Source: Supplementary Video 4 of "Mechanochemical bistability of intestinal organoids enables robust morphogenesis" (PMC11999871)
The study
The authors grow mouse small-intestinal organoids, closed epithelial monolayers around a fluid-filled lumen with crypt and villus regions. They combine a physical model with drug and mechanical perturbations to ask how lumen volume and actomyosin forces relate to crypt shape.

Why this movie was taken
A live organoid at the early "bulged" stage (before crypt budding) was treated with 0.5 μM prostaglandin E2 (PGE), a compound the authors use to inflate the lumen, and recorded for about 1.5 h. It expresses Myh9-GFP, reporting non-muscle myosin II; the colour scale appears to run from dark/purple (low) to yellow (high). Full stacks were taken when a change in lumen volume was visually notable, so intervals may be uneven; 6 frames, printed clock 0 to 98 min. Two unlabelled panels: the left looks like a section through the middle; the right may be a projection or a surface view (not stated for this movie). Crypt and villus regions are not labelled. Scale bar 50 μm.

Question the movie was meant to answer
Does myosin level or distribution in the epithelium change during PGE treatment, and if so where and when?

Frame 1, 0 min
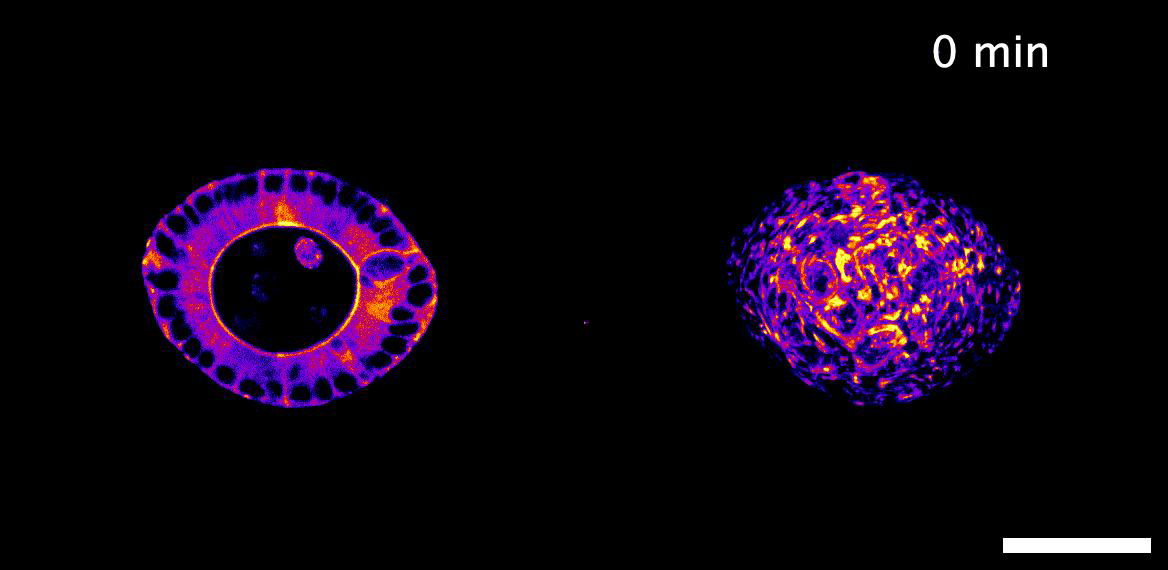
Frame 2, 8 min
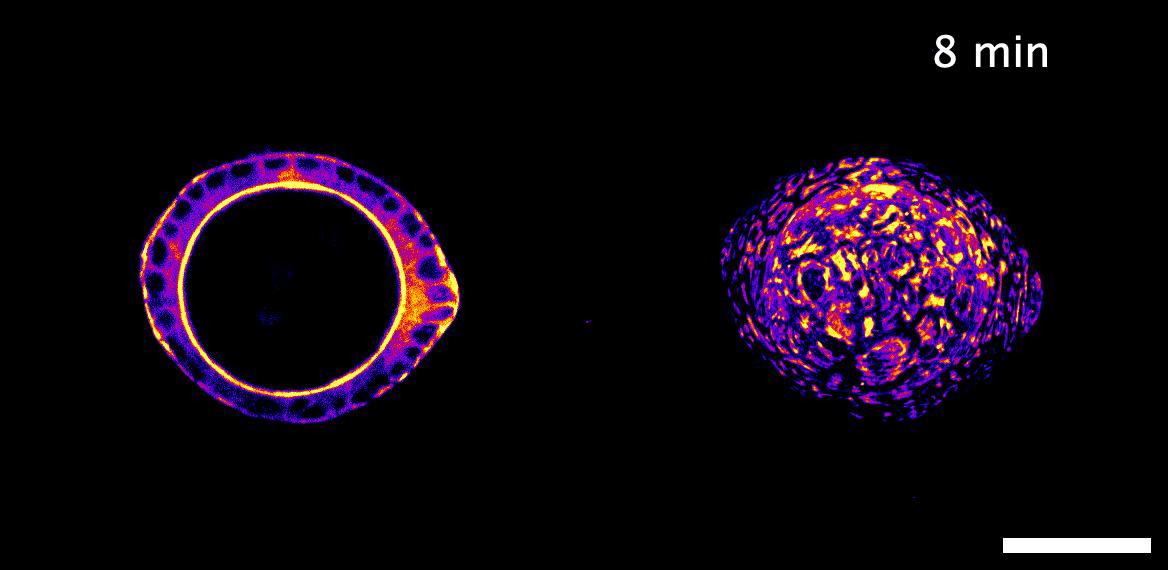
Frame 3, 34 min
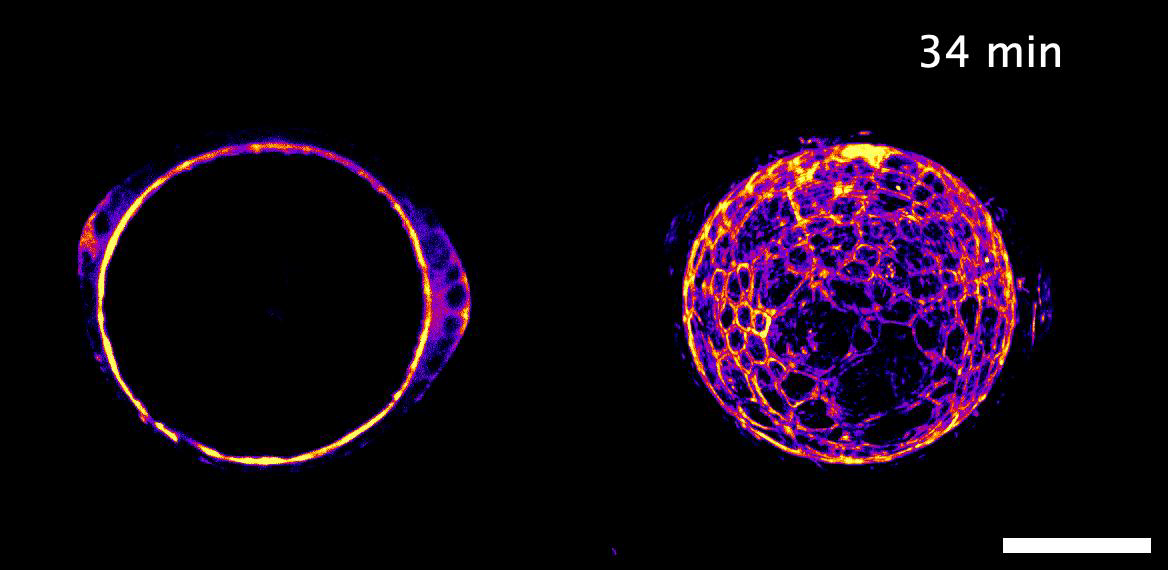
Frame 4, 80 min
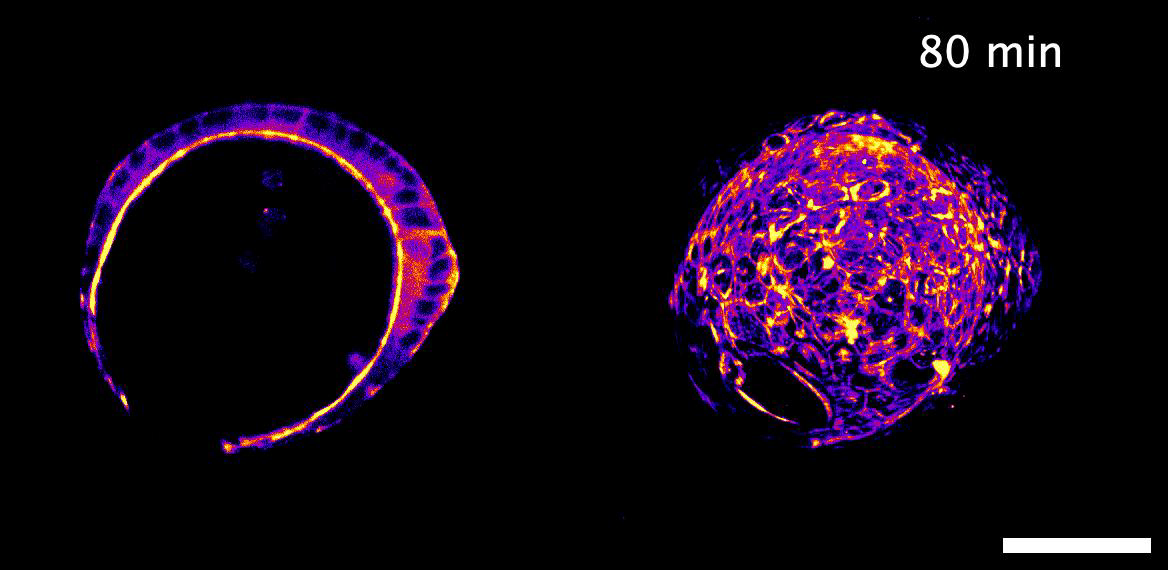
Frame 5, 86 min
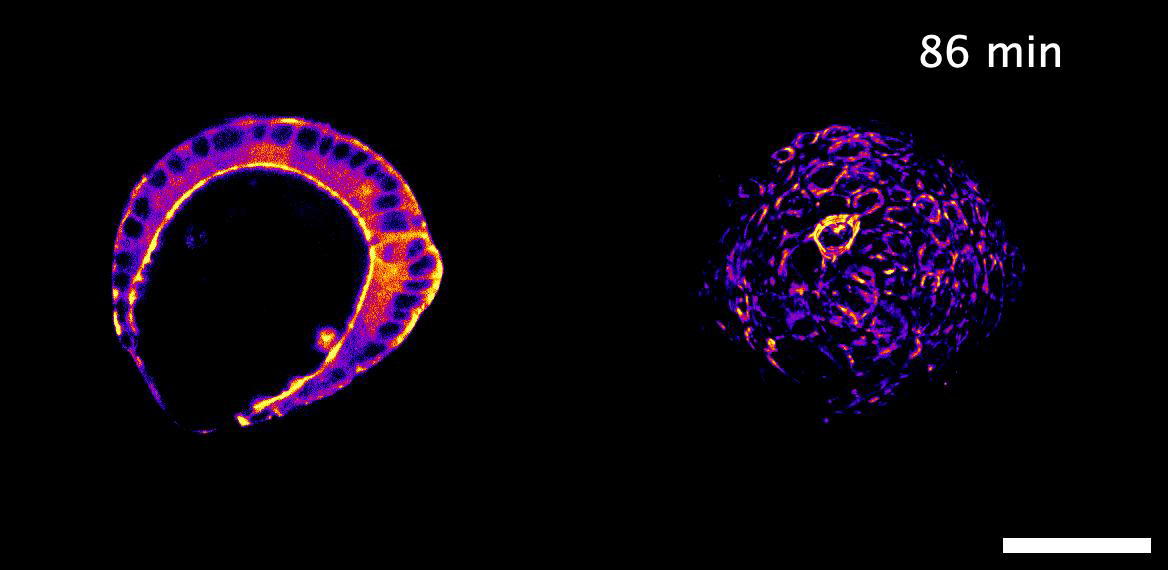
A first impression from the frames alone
Apical myosin is recruited within 8 min, exceeding what the expanding surface would dilute. Seen: the belt brightens to display saturation almost all round while the lumen widens from about 50 to 75 μm, and cytoplasmic signal falls across much of the wall. Inference: apical area roughly doubles for a near-spherical lumen, so a fixed apical pool should dim by about half. A brighter, apparently thicker belt therefore implies a net gain of apical myosin, probably from the cytoplasm. Tension-driven recruitment would brace the wall against inflation; direct PGE signalling could give the same result.

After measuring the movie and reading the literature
Gut organoid lining gains myosin as it inflates
In one mouse gut organoid, the inner (lumen-facing) surface of the wall showed more of the motor protein myosin after 8 minutes of drug-driven swelling, although stretching alone should have thinned it out, and the extra myosin was gone after the organoid had burst and shrunk; whether stretch or the drug caused this was not tested.

Not tested, because no such data exist in the files: unsaturated intensity, a membrane marker in the same organoid, PGE with swelling blocked, and inflation without PGE. What follows is one organoid and one 8-minute interval.

When a closed epithelium inflates, its lumen-facing cortex must cover more area, and a fixed pool of myosin there would thin out. Here it does the opposite. The lumen grows from 45 to 70 µm across; apical area rises 2.2-fold while wall volume stays within 3%, so the sections are comparable. Saturated angles go from 9-11% to 93%. Belt signal above cytoplasm rises in 12 of 12 sectors, at least about 2.6-fold per area and 6-fold in total. The belt is not wider (1.9 against 2.0 µm); its thicker look is clipping.

Brighter imaging contributes: total wall signal rises 43%. But the apical share, which uniform gain cannot alter, goes from about 5% to at least 23%, then 2% after the organoid has burst and shrunk. LifeAct-GFP gives a partial control. In Video 2 actin peak intensity halves on first inflation, and it rebounds on collapse in 2 of 2 movies. Yet its apparent pool still rises 1.5-fold in an hour, so dilution is not exact.

The cytoplasmic source is only partly supported: cytoplasm drops in 8 of 12 sectors, the mean change includes zero, and mid-wall loss covers about a quarter of the apical gain.

The cause is open. Loss after shrinkage, with no washout described, leans towards stretch or geometry over PGE (inference). Against a direct pressure read-out, the belt stays bright when the wall is already open at 80 and 86 min. Frame 6 also ends with less apical and more basal myosin than frame 1, so it is not a simple return.

The paper prints these frames in Extended Data Fig. 1f but points only to basal myosin in the crypt, and plots a falling apical-to-basal ratio. That is compatible: at the right bulge both surfaces brighten, with the basal side rising more (clipped). Left as new is the absolute apical gain around the lumen. The paper's other bulged example, in Fig. 3c, does not obviously show it, so 1 of 2 organoids seen; generality is unproven.

Stretch-organised actomyosin in pressurised epithelia is already proposed (PMC10690596). This is a plausible new case of a known kind.

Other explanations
1. Display gain or depth/scattering change. For: wall total +43% in frame 2, +30% in frame 6; LifeAct apparent pool also rises somewhat on inflation. Against: the share of signal that is apical goes about 5%, at least 23%, 2%. A non-linear display or layer-specific attenuation is not excluded. About 15% as the whole explanation.
2. Direct PGE signalling as main driver. For: present by 8 min; no blocked-swelling control. Against: gone at 98 min with no washout described, though desensitisation could do this. About 25%.
3. Section plane or tilt. Against: conserved wall volume, unchanged belt width. About 5%.
4. Wall thinning merges cytoplasm and basal signal into the belt. Applies to frame 3 (median wall 3.2 µm), not frame 2 (13 µm).
5. Pressure itself holds the belt. Cannot tell: at 80 and 86 min the wall is open yet about 47% of angles are saturated. This goes against an immediate tension read-out, but the rupture time is unknown and stretch may persist.

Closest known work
- PMC11999871 (source, opened): nearest. Same organoid, drug and frames; fast, reversible myosin redistribution on inflation reported as a basal shift in crypts. Left as new: an absolute apical gain round the whole lumen that beats dilution, in one organoid.
- PMC10690596 (opened): nearest outside the source. Domes under fluid pressure; stiffness and tension rise with apical area and depend on myosin II, with cortical actomyosin accumulation in its schematic. Differs: AFM and dome culture, no live myosin reporter over minutes in the passages read.
- PMC9930133 (opened): actomyosin-containing apical bulkheads oppose bile pressure in hepatocytes. Differs: no recruitment on inflation in the passages read.
- PMC11518831 (abstract opening only): stretch of C. elegans spermathecal cells activates Rho. Differs: tissue and readout.
- The group's earlier paper (reference 22) could not be read, so an earlier report there is not excluded.

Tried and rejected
- Inverting colour by luma alone failed; replaced by luma plus chroma matching.
- First shell-weighted totals were wrong (unit error); redone in a check and only those are used.
- Automatic lumen masks failed in frames 3-5 and in the LifeAct movies; replaced by radial peak tracking.
- Belt thickening rejected as a separate finding (1.9 to 2.0 µm).
- Video 3 frames 1-11 not used: lumen fluorescence saturates the early frames. Thus the first inflation with LifeAct rests on Video 2 alone.
- My first wording, that LifeAct simply dilutes, was too strong and is withdrawn: its apparent pool rises x1.5 in 1 h, and by several fold over the following hours in Video 2.

